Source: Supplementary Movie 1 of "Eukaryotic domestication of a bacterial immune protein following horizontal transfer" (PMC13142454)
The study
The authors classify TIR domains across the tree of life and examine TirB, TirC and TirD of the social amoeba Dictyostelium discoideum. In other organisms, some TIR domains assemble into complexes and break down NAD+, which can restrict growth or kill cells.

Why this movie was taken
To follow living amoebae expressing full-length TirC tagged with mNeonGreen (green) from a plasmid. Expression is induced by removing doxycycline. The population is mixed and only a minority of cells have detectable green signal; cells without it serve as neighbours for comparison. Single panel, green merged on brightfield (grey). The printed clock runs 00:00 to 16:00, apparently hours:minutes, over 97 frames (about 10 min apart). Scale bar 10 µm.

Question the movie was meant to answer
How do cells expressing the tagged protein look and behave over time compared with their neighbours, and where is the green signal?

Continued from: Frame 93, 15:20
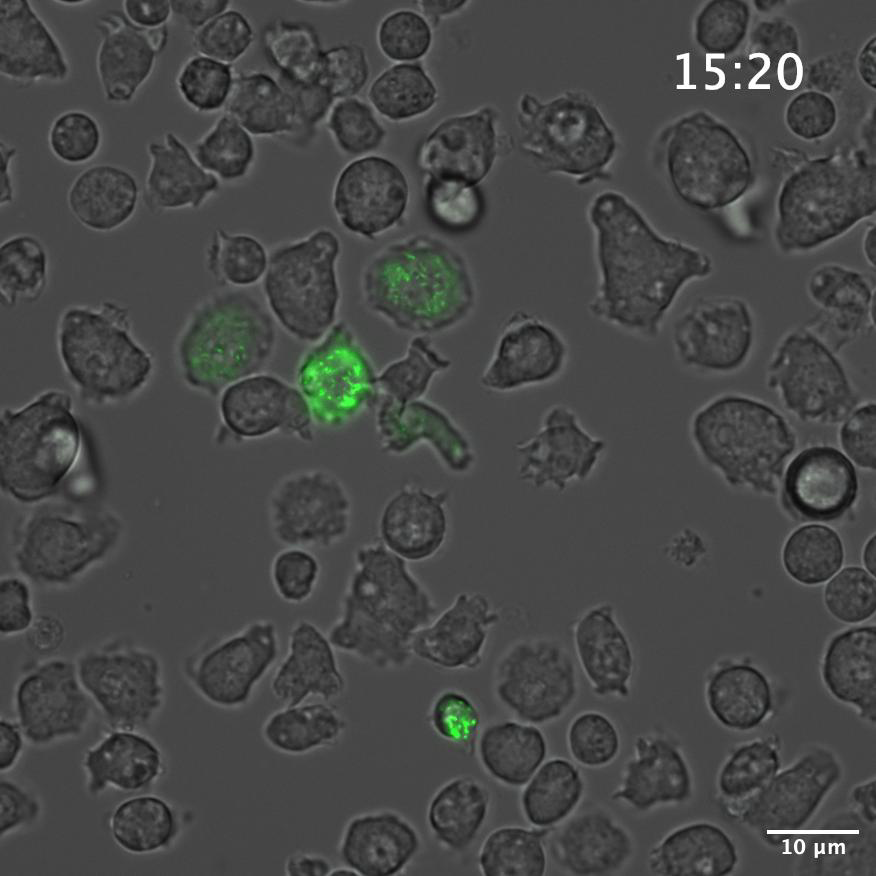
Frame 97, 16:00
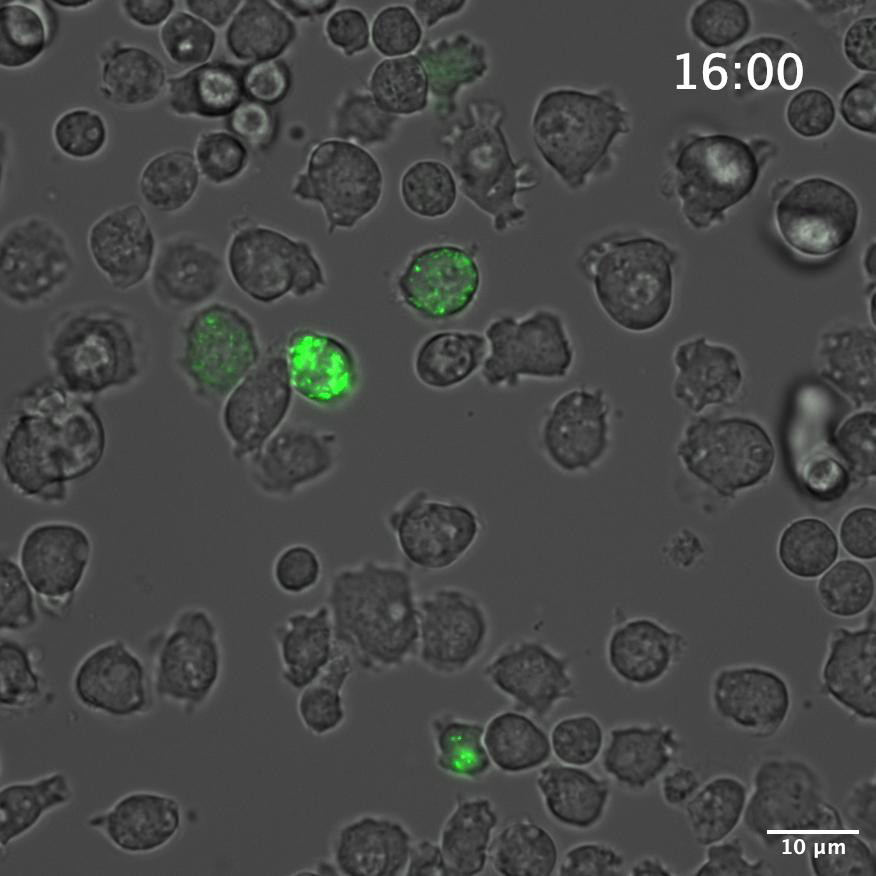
The upper sister migrates strongly to the end, but with little TirC left. It runs about 18 µm as a spindle by 15:30, pauses and rounds among its neighbours, then covers about 16 µm more in the last ten minutes, ending ruffled and dim, its TirC still mostly diffuse and only about a third of its 11:50 total. Fast crawling is therefore compatible with low, diffuse TirC; whether losing TirC freed it to move, or an active cell simply lost its TirC, cannot be told. Its sister, still strongly punctate, shifts only about 4 µm, but loses its compact shape and ruffles, with TirC changing from rods to puncta to one cluster, so its cortex is not frozen.

The brightest cell bends into a crescent that separates its TirC into short rods, then rounds as they crowd into large patches around a gap. Mobile mitochondria still fit, as do loose assemblies. The upper-right cell spreads into lobes with refractile vacuoles, then rounds, nearly in place.

After 16 hours all five expressing cells survive, with one completed division. Obvious TirC killing is therefore not seen. Expressing cells step at least as far as unlabelled ones, and the whole field, about 70 resolved cells throughout, shows little net growth, so neither slower migration nor slower division can be attributed to TirC.

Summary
Dictyostelium amoebae crawl and divide by coupling actin protrusion to myosin contraction, and some of these cells also carry TirC-mNeonGreen. At 00:00 three cells express it strongly in puncta and a fourth weakly and more diffusely. All keep stretching, spreading and rounding, so their energy supply supports an active cortex throughout. TirC accumulates: the brightest cell's total signal roughly triples by 05:40, then rises slowly. That cell stays round from about 04:40 to 06:00, pinches into two lobes at 06:10–06:20, then becomes one body again by 06:40. The lower cell rounds at 06:30 and divides by 07:30, giving two sisters with nearly equal TirC. Puncta repeatedly gather, form chains or rods and disperse within ten minutes, while vacuoles come and go. From about 12:00 the upper sister loses its puncta and some two-thirds of its signal, then migrates far from 15:00 to 16:00. One unlabelled cell collapses by 03:10 and neighbours crowd onto its remains. All five expressing cells end intact.

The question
The movie answers this partly. Localisation is clear at this resolution: TirC lies in puncta, patches and short rods within the cell body, with some diffuse signal, and is sparse in thin protrusions (00:00, 05:40, 11:30, 13:00). Its organelle, if any, is unidentified. Expressing cells resemble unlabelled neighbours in outline, ruffling and vacuoles; one divides (07:10–07:30), and none dies by 16:00, whereas an unlabelled cell does (03:00–03:10). Their typical ten-minute step, 1–2 µm, is no smaller than that of unlabelled cells, so slowed migration is not supported. The field shows little net growth, so the single division says little about slower growth. With four starting cells, approximate tracking of crowded neighbours and no tag-only control, subtle effects remain open. NAD+ was not measured.

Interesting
1. The brightest cell's waist reverses after prolonged rounding (04:40–06:40). High TirC might delay mitosis or destabilise cytokinesis, leaving two nuclei, but a temporary cortical constriction is equally plausible; furrows also regress in unlabelled-for-TirC multinucleate mutants (PMC9016623). Confidence is low. Histone and myosin II markers across many expression levels would test this.

2. The sisters diverge hours after an equal division: one loses most of its TirC, turns diffuse and migrates, while the other keeps its signal, clusters and often stays compact (12:10–16:00). Plasmid loss, falling synthesis or faster turnover could lower TirC; lower TirC might free movement, or cell state could drive both. The signal loss is clear, its cause and effect unknown; the punctate sister's run at 14:10–14:20 argues against a strict block. Tracking many sister pairs with volumetric imaging would test it.

3. TirC's rods and puncta reorganise reversibly (12:30–13:00, 15:20), suggesting mobile mitochondria or loose assemblies rather than fixed aggregates. Confidence is moderate for reversibility, low for mitochondria. Co-imaging a mitochondrial marker, photobleaching, and mutants lacking catalysis or self-association would separate these, with an NAD+ sensor testing activity.

